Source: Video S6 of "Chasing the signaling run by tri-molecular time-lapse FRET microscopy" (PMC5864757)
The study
The authors use time-lapse fluorescence and FRET microscopy to follow tagged signalling proteins binding one another in living cultured cells after a stimulus, and relate this to what the cells then do.

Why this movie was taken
It is the single-protein case, with one tagged protein and no second binding partner added. Human lung cancer cells (NCI-H1299, p53-deficient) were transiently transfected to overexpress TIAF1 (TGF-β1-induced antiapoptotic factor) fused to the yellow fluorescent protein EYFP, then stimulated with TGF-β1 (5 ng/ml). Green shows EYFP-TIAF1; there is no separate marker for the nucleus, the membrane or cell death. Single panel, inverted widefield fluorescence microscope (Olympus IX81), 31 frames. No clock or scale bar is visible in the frames supplied; the frame interval and scale are not given, nor is it stated whether the first frame is before or after TGF-β1 was added.

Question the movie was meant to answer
After TGF-β1, do the distribution of TIAF1 within the cell and the cell's appearance change over time, and if so how?

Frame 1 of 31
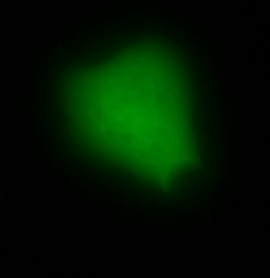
A single H1299 lung carcinoma cell is holding its EYFP-TIAF1 mostly in a diffuse pool, and it appears spread and attached. Its outline is broad and angular, and at one end two pointed corners flank a concave edge, as expected where a contractile cortex is strung between adhesion sites. The fusion protein fills the cell body with no obvious large aggregates. There are only a few faint specks, and small dim patches that are probably vesicles or other organelles excluding it. No nucleus stands out as filled or empty, so nuclear and cytoplasmic TIAF1 cannot be separated here. The brighter centre may simply be thicker cell, since widefield light sums through depth.

TGF-β1 normally engages its surface receptor kinases, which phosphorylate Smad2/3; these join Smad4 and enter the nucleus to regulate genes. TIAF1 is a small protein induced by this cytokine. In other work it binds Smad4 and self-associates into aggregates after TGF-β1, and it can protect or harm cells depending on context. Without p53 or an added partner, this cell tests whether overexpressed TIAF1 redistributes or clusters by itself, and whether cell shape changes with it. Whether TGF-β1 is already present is unknown, so this frame is a starting reference rather than a proven unstimulated state.

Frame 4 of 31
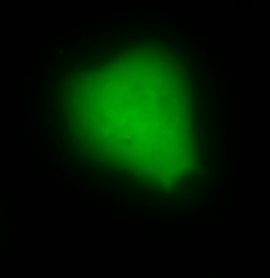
The cell is still holding EYFP-TIAF1 as one diffuse pool, with no sign of moving it into a particular compartment or building aggregates. Nearly all the brightening comes between the first two frames, by 12–15% in thin and thick regions alike, which looks more like a change in illumination or exposure than new protein. After that the cell's summed fluorescence is flat: the thick interior gains about 5% while the thin margin loses about as much, as if cytoplasm has begun to gather toward the middle. Neither change is yet evidence of a TGF-β1 response. A thin bright streak beside one of the dim, probably vesicular, patches appears only in the latest frame and is too brief to call a cluster.

The cell stays spread and angular, so it has neither rounded up nor blebbed. The concave edge between the two pointed corners has become shallower, perhaps because the cortex there has slackened or cytoplasm has pushed into the gap. It is a small local adjustment, and ordinary edge movement could explain it without TGF-β1.

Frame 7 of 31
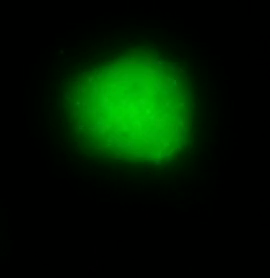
The cell is pulling in its pointed end, and as it does so EYFP-TIAF1 becomes punctate near the margin. The corner withdraws toward the cell body in every frame, in slightly longer steps, and the concave edge is lost, while the opposite end draws in only a little and one side stays in place. Such one-sided shortening suggests that adhesions at the corner are releasing while actomyosin pulls the cortex inward. This makes the earlier shallowing of the concave edge look more like the start of retraction than cytoplasm filling the gap.

About a dozen bright puncta stand out by the latest frame, where only two or three did one frame before. They lie near the side that has not moved as well as the withdrawing end, so folding of a retracting edge cannot explain them all, and the fine texture of the centre is unchanged, which argues against a simple focus shift. They are the first good candidates for TIAF1 self-aggregates, reported after TGF-β1 in other work (PMC6733429), although vesicles or adhesion remnants remain possible. Most protein is still diffuse. It brightens most over the centre, but the cell's summed signal does not rise, so the same protein is being stacked in a thicker cell. Retraction could be a response to TGF-β1, overexpression stress, light damage or ordinary motility.

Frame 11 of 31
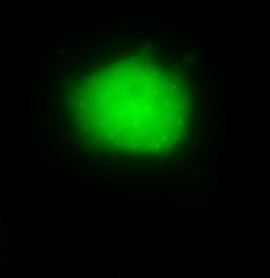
The cell is rounding up: it keeps drawing its edges toward a thickening centre, now from more than one side. The margin beside the withdrawn corner moves in further. On the opposite side a broad bulge narrows to a dim point because its shoulders retreat while its tip stays put; the tip may be held by an adhesion, or may be the base of a new outgrowth. A faint, blurred lobe also appears outside the neighbouring margin, but only in the latest frame. It could be a first bleb, where membrane lifts off the cortex, or a thin protrusion, and it needs to persist to count.

The EYFP-TIAF1 puncta are now established. Most of those near the margin can be followed from frame to frame, a few more join them to make roughly 15, and their contrast rises somewhat at first and then levels off. They move inward with the margin, so they are attached to the cell and probably held near its cortex. Persistent cortical puncta fit small TIAF1 aggregates that form before any clear blebbing, though without EYFP alone or a vesicle marker they could be organelles or adhesion remnants. Most protein stays diffuse, and the brighter centre again reflects thickening, because the cell's summed signal is unchanged.

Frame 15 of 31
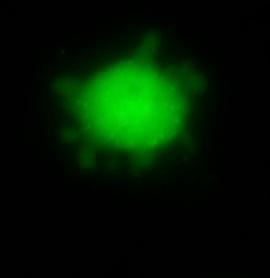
The cell is now blebbing all around its margin, while the body contracts toward a near-sphere. A few smooth, blunt lobes swell out first, one of them by elongation of the dim point left between the retreating shoulders, and more follow on other sides, including a large one beside the upper flank and a late broad one beneath the body. Probably, contraction has raised internal pressure, and cytosol pushes membrane outward where it has come loose from the actin cortex. Most lobes persist once formed and change only slowly. In other cells a new cortex forms inside a bleb and pulls it back within a minute or two (PMC4632591); none is pulled back here, suggesting little cortical recovery, although the frame interval is unknown.

Diffuse EYFP-TIAF1 enters the lobes, as freely mobile protein would; their dimness fits thin volumes. Central signal has stopped rising. The puncta stay behind at the margin of the body, without growing, so they are less mobile than the diffuse pool and probably tied to the remaining cortex. They were present before these blebs, but that order alone does not make them the cause. Blebbing resembles early cell death, but apoptosis, necrosis and light damage cannot be separated here, nor can TGF-β1 or TIAF1 be assigned as cause.

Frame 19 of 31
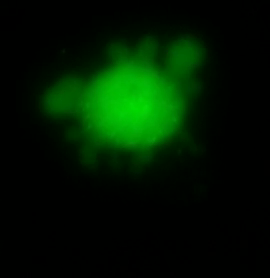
The cell has stopped contracting much and is now inflating a few of its blebs into large, rounded balloons. Two sites dominate: the lobe on one flank swells over about two frames and then holds, and later part of the broad lobe near the upper flank balloons into a sphere, mostly within one frame. A smaller lobe also emerges beside the older upper one, which shortens, while the lower lobes barely change. Pressure-driven cytosol is probably entering where membrane has lost cortical support, although water uptake through failing ion control could also inflate blebs.

EYFP-TIAF1 fills the two balloons evenly and more brightly than before, as a mobile protein would in thicker lobes. The body's centre dims by about 8% while the whole cell's signal falls by only 1–2%, so most of this is diffuse protein flowing outward rather than leaking or bleaching, and gross membrane rupture is unlikely. The puncta lose contrast, but several remain in place at the body's margin, and none is seen moving into a balloon. They are therefore neither growing nor dispersing freely with the cytosol. The cause of blebbing remains unresolved.

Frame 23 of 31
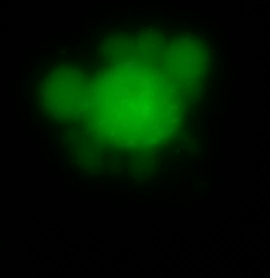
The cell is now swelling at nearly all its blebs at once, which looks more like water entering than like contraction squeezing out a fixed volume. The flank balloon grows and rounds into a sphere, and the one near the upper flank also enlarges. The two upper lobes widen until they meet or overlap, and the lower lobes broaden. Growth is slow at first and fastest in the last step or two. The body's outline barely shrinks meanwhile, so total volume is probably rising, perhaps as ion pumping fails, although the body could be flattening unseen.

EYFP-TIAF1 dims steadily in the body while the balloons hold their brightness, so the contrast between them narrows. Bleaching alone should dim both; dilution by water and outflow into thickening blebs fit better, with slow leakage possible. The balloons' retained signal still argues against wholesale rupture. The specks fade further, with no new aggregates. Swelling leans toward necrotic-type injury, but without a death marker or control, neither that nor a TGF-β1 or TIAF1 cause is established.

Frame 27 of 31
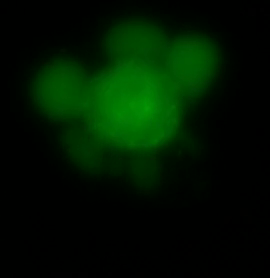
The cell is still swelling, and its two upper blebs have coalesced into one smooth dome. The cleft between them vanishes within a single frame, probably because the last strip of membrane anchored to the cortex peeled away and joined the two lobes. The dome then enlarges a little, the flank balloons grow more gradually and one lower lobe lengthens, but expansion nearly stalls by the end. Internal and external pressures may be approaching balance, or membrane may be running short.

EYFP-TIAF1 keeps dimming in the body, and the flank balloons, which had held their brightness, now dim too despite enlarging. Redistribution into blebs therefore no longer explains the loss alone; dilution, bleaching and slow leakage could each contribute. The lobes stay filled, so no abrupt rupture is seen. As the diffuse pool fades, a pre-existing brighter off-centre patch and marginal specks stand out more, perhaps less mobile protein or organelles, but new TIAF1 aggregation is not evident.

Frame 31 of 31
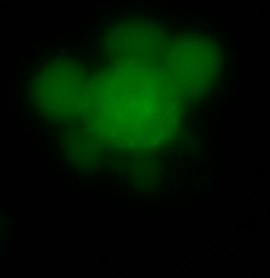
The cell has nearly stopped changing shape: its balloons and merged dome hold their positions, with at most slight further spread of the balloon near the upper flank. No bleb is drawn back, so the cell shows no sign of rebuilding a contractile cortex beneath the detached membrane. Swelling has probably reached a mechanical or osmotic limit.

EYFP-TIAF1 still fades, now by nearly the same fraction, 7–9%, in the body and in each balloon. With the outline almost fixed, neither dilution nor further outflow readily explains such even dimming; bleaching or slow leakage fits better, and the filled lobes still argue against abrupt rupture. The off-centre patch and marginal puncta stay in place and dim too, so they are not gathering more TIAF1.

Over the movie, the cell retracted and gained a ring of marginal TIAF1 puncta, then rounded, blebbed and ballooned. The puncta are plausible small aggregates and some lasted to the end, but most TIAF1 stayed diffuse; nuclear movement could not be judged. The ending suggests severe, probably lethal injury, but one cell without controls cannot assign it to TGF-β1, TIAF1 or light damage.

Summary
TGF-β1 normally signals through receptor kinases and Smads. In other work, TIAF1 binds Smad4 and self-aggregates after this cytokine, partly independently of those receptors, and a lack of p53 favours aggregation (PMC6733429). This p53-deficient cell overexpresses EYFP-TIAF1 with no added partner. Events can be placed only by frame number.

The cell begins spread and angular, with diffuse TIAF1 (frames 1–4). It withdraws its pointed end by frame 7, probably through adhesion release and actomyosin pull, and about a dozen TIAF1 puncta appear near its margin between frames 6 and 7. It rounds up by frame 11. TIAF1 signal climbs over the thickening centre while the whole cell's signal stays level, so protein is stacked rather than made. By frame 15 blunt blebs surround the body, probably where pressure lifts membrane off the cortex. Between frames 15 and 23 several inflate into balloons, which fits water entry. Two upper lobes join into a dome at frame 24, and expansion nearly stops by frame 27.

Diffuse TIAF1 flows into the blebs and the body dims; later body and balloons fade together. The lobes stay filled, which argues against abrupt rupture. The injury looks severe and probably lethal, though no death marker confirms it.

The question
The movie answers partly. Appearance changes clearly: the cell is spread in frame 1, retracting in frame 7, rounded and blebbing in frame 15, and ballooned in frames 23 and 31. TIAF1 distribution changes in two ways. A small part becomes marginal puncta, rising from two or three in frame 6 to about 15 by frames 8–13; they precede clear blebbing, stay with the body, and about eight can be followed to the end. Most protein stays diffuse and follows cytoplasm into the blebs. The authors' legend calls the puncta aggregates forming within 60 min, followed by blebbing at 180 min and apoptosis. The order agrees with the frames, but the clock times cannot be checked, and nothing here proves that the puncta are aggregated TIAF1 or that death is apoptotic. Nuclear entry cannot be judged without a nuclear marker.

Whether TGF-β1 caused any of this is not answered. The time of addition is not shown, and one cell without controls cannot separate TGF-β1 from overexpression stress or light damage.

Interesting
1. TIAF1 puncta appear abruptly as the cell starts to retract, including beside a margin that is not moving (frames 6–8), and remain at the body margin while diffuse protein fills the blebs. A residual cortex may hold small aggregates. Confidence is high that they form and stay, moderate that they are TIAF1 aggregates. Test with EYFP alone, an aggregation-defective TIAF1, FRAP, and actin, adhesion and vesicle markers, with and without TGF-β1.

2. The cell blebs in two phases: narrow lobes (frames 11–15), then balloons that do not retract, two lobes merging (frames 17–31). Contraction may give way to osmotic swelling. In other cells, caspase-3 can drive apoptosis on into swelling, lytic death (PMC5216131), so swelling does not exclude an apoptotic start. The shape change is certain, the mechanism moderately likely. Test with ROCK and caspase inhibitors, added osmolyte, and a membrane-impermeant death dye.

3. EYFP-TIAF1 dims almost equally in body and balloons once the outline is nearly fixed (frames 27–31). Besides bleaching or leakage, YFP is known to be quenched by acid and chloride (PMC4047046), so ionic failure could contribute. Confidence is low. Test with a chloride- and pH-insensitive tag, bleaching controls and a co-expressed inert fluorescent protein.

